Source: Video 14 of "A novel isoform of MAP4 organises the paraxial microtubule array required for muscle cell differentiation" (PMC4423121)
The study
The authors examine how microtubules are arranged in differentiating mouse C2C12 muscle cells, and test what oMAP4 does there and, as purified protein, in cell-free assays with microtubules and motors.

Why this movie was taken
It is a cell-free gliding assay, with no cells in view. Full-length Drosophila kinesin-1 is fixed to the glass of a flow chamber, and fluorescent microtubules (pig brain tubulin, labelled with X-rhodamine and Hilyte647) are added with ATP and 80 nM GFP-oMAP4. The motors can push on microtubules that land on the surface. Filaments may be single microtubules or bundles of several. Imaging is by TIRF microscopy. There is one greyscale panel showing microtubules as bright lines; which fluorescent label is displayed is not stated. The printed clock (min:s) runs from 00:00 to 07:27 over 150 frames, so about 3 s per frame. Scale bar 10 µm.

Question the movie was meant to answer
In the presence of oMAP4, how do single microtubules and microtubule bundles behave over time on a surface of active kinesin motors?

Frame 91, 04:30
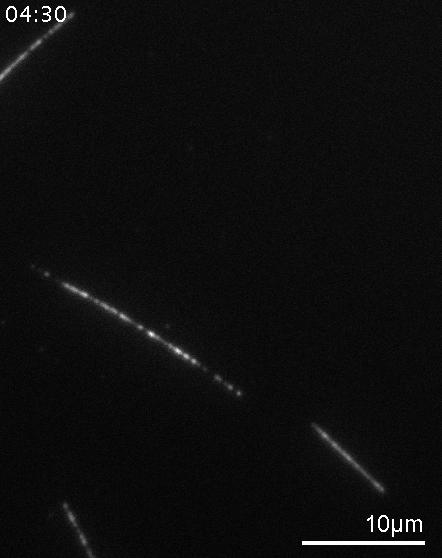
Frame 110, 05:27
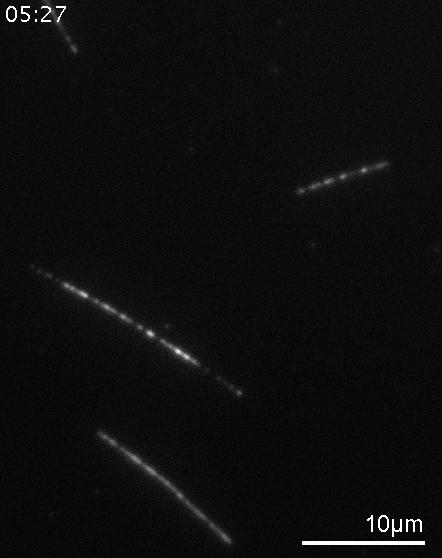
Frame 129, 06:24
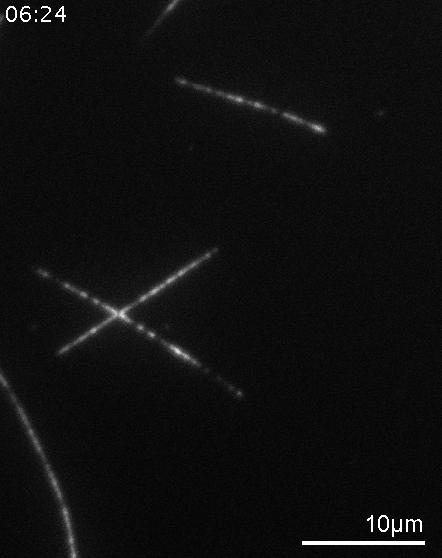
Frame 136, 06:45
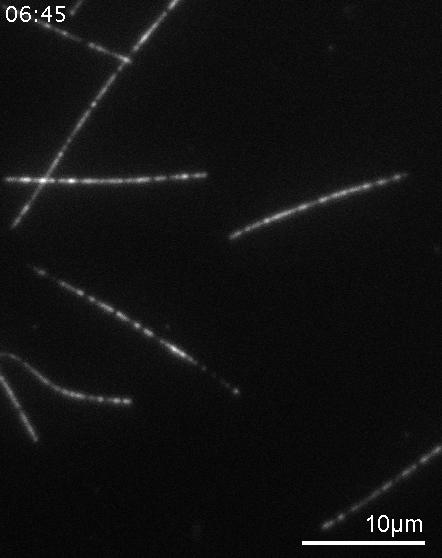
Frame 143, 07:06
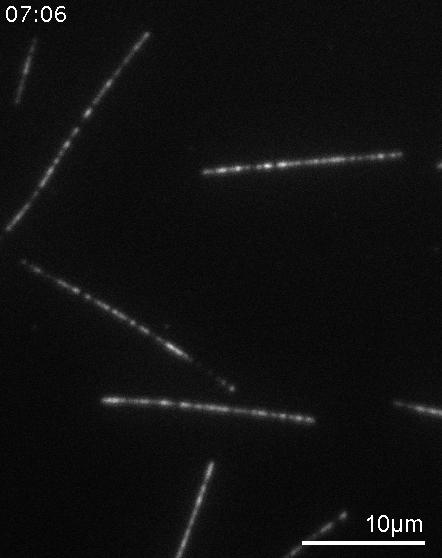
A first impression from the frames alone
A filament that 'lands' on the bundle may be the single lost there seconds earlier, held out of view by a tether. The 17 µm single was pushed over the bundle and is down to a bright rear and faint front at 05:18, then gone by 05:27. At about 05:39-05:42 a filament appears with its rear on the bundle, within roughly 1 µm of the earlier crossing by eye, and glides away. The notes treat this as a fresh landing. A 14 µm single lost at the bundle near 01:00 also reappeared there, so this could be a second case. A freely diffusing filament would be unlikely to return to the same spot with its tail on the bundle. A weak oMAP4 link at the tail could hold it there while its body floats above the TIRF field. That would be a capture mode hidden by the idea that singles never bind. Chance landing remains possible.

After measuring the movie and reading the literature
A vanished microtubule returns at the same crossing
Two of the five microtubules that disappeared completely while being pushed over a stationary bundle came back as the same filaments near the same crossing, one of them after 18 seconds, turned by 58 degrees and displaced by only about 0.1 µm.

What this movie cannot settle comes first: there is no oMAP4-free gliding movie and no oMAP4 channel, so the proposed tether is untested. What it can settle is whether the filament that 'lands' on the bundle is the one lost there. It is.

Speckles on each microtubule serve as a barcode. The filament lost after frame 108 and the one seen 18 s later share theirs over 13 µm: r=0.84, same orientation, at the expected alignment, against at most 0.68 for 35 other profiles; one short fragment reached 0.77. A second filament, lost early on, also came back (r=0.88). By eye, 11 filaments crossed the bundle, 5 were wholly lost, 2 returned and 3 did not. Return is therefore not the rule.

The first reader's geometry needs correcting. The filament did not return with its tail on the bundle: it was already gliding at 0.84 µm/s, with 5.2 µm of tail raised beyond the crossing. A tail tether is excluded for this case. What stayed was the crossing, within about 0.1 µm, although the filament turned 58° and advanced 1.7 µm instead of about 15 µm. In between nothing is visible near the crossing. So it had come off the motors and hovered.

Was it held? A free 17 µm rod drifts only 2-3 µm in this time, so coming back nearby needs no tether. Coming back this precisely while turning this far is rare in simulation, 0.06-0.2%, but the model has no wall, flow or motors and the event was chosen after it was seen. The second filament gives mixed support: in frame 21 it lies dim on both sides of the bundle in mid-turn (0.6% by diffusion), but its crossing drifted about 1.1 µm, and its later return is unremarkable, 10-14%. A rod pinned tightly at mid-length could not lift both arms, so a link would have to be long or the filament bent. I put holding at even odds in case 1, and oMAP4 as the holder at about one in four.

The paper's gliding passages and Figure 7 do not report this; Figure 7C skips both events. Nearest opened papers follow the height of gliding microtubules, and one leaves crossing events out of its analysis. New, then, is a proven same-filament return in 2 of 5 losses, with one strikingly precise. The deciding test is to count same-spot returns with and without oMAP4, imaged deeper than TIRF.

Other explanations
1. Slow free diffusion after detachment, no tether (40%). For: a 17 µm rod drifts only 2-3 µm rms in 18 s, so return to the neighbourhood is expected, contrary to the first reader; 3 of 5 did not return; case 2's later return fits it (10-14%). Against: the joint position and turn in case 1 (0.06-0.2%), checks. No methyl cellulose is listed in the gliding mix.
2. Chance landing of another filament (3% or less): speckle r=0.84 and 0.88, polarity kept.
3. One surface kinesin as swivel beside the bundle (5-10%). Against in case 1: a working motor would have advanced the filament about 15 µm, it moved 1.7 µm; a stuck motor would have stopped it before frame 108. In case 2 motors could have contributed to the turn in frames 20-22, where advance never stopped fully.
4. Tail tether, the first reader's version: excluded for case 1 (5.2 µm of tail beyond the crossing on return).
5. Ordinary climbing with the front re-landing: this is what happens in frames 62-67, where the rear keeps gliding and the raised front drops in one frame. Excluded for case 1, where the rear half vanished too.
6. Focus, splice or bleaching: other filaments and the bundle stay sharp and steady; no repeated frames.

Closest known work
PMC4423121 (opened): same movie; bundles resist motors, singles slow by about 5%; zippering is said to occur typically at 10-30°. Differs: here the single crossed at about 80° before loss and did not zipper. 
PMC6510761 (opened, passages): interference microscopy shows the height of gliding microtubules varying, with motors binding and unbinding along them. Same: out-of-plane gliding filament. Differs: no loss and return at an obstacle. 
PMC4569553 (opened, passages): speckles on gliding microtubules used as probes of height and rotation; filaments with crossing events were left out; cites that obstacles trigger kinesin-1 detachment. 
PMC11969655 (abstract opening only): bleached barcodes to identify gliding microtubules. 
Left as new: speckle-proven return of a wholly lost filament to the same crossing, 2 of 5 losses. The search was nine queries of titles and abstracts only.

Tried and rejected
Tail tether (back-projected rear). Hidden alignment along the bundle while dark (no added intensity). Faint filament radiating from the crossing in frames 109-113 (at most 1.1 counts; the same test finds the raised filament of frame 21 at about 6; it does not find the very faint one in frame 25, which lies outside most of its radius). Third return in frames 62-67: rejected, the rear never stopped gliding. Return of the second filament lost at frame 108: no convincing match among later filaments tried. A filament lost on crossing a single near frame 126 did not visibly return. The null set is small (35 profiles), and one short-overlap profile reached 0.77.

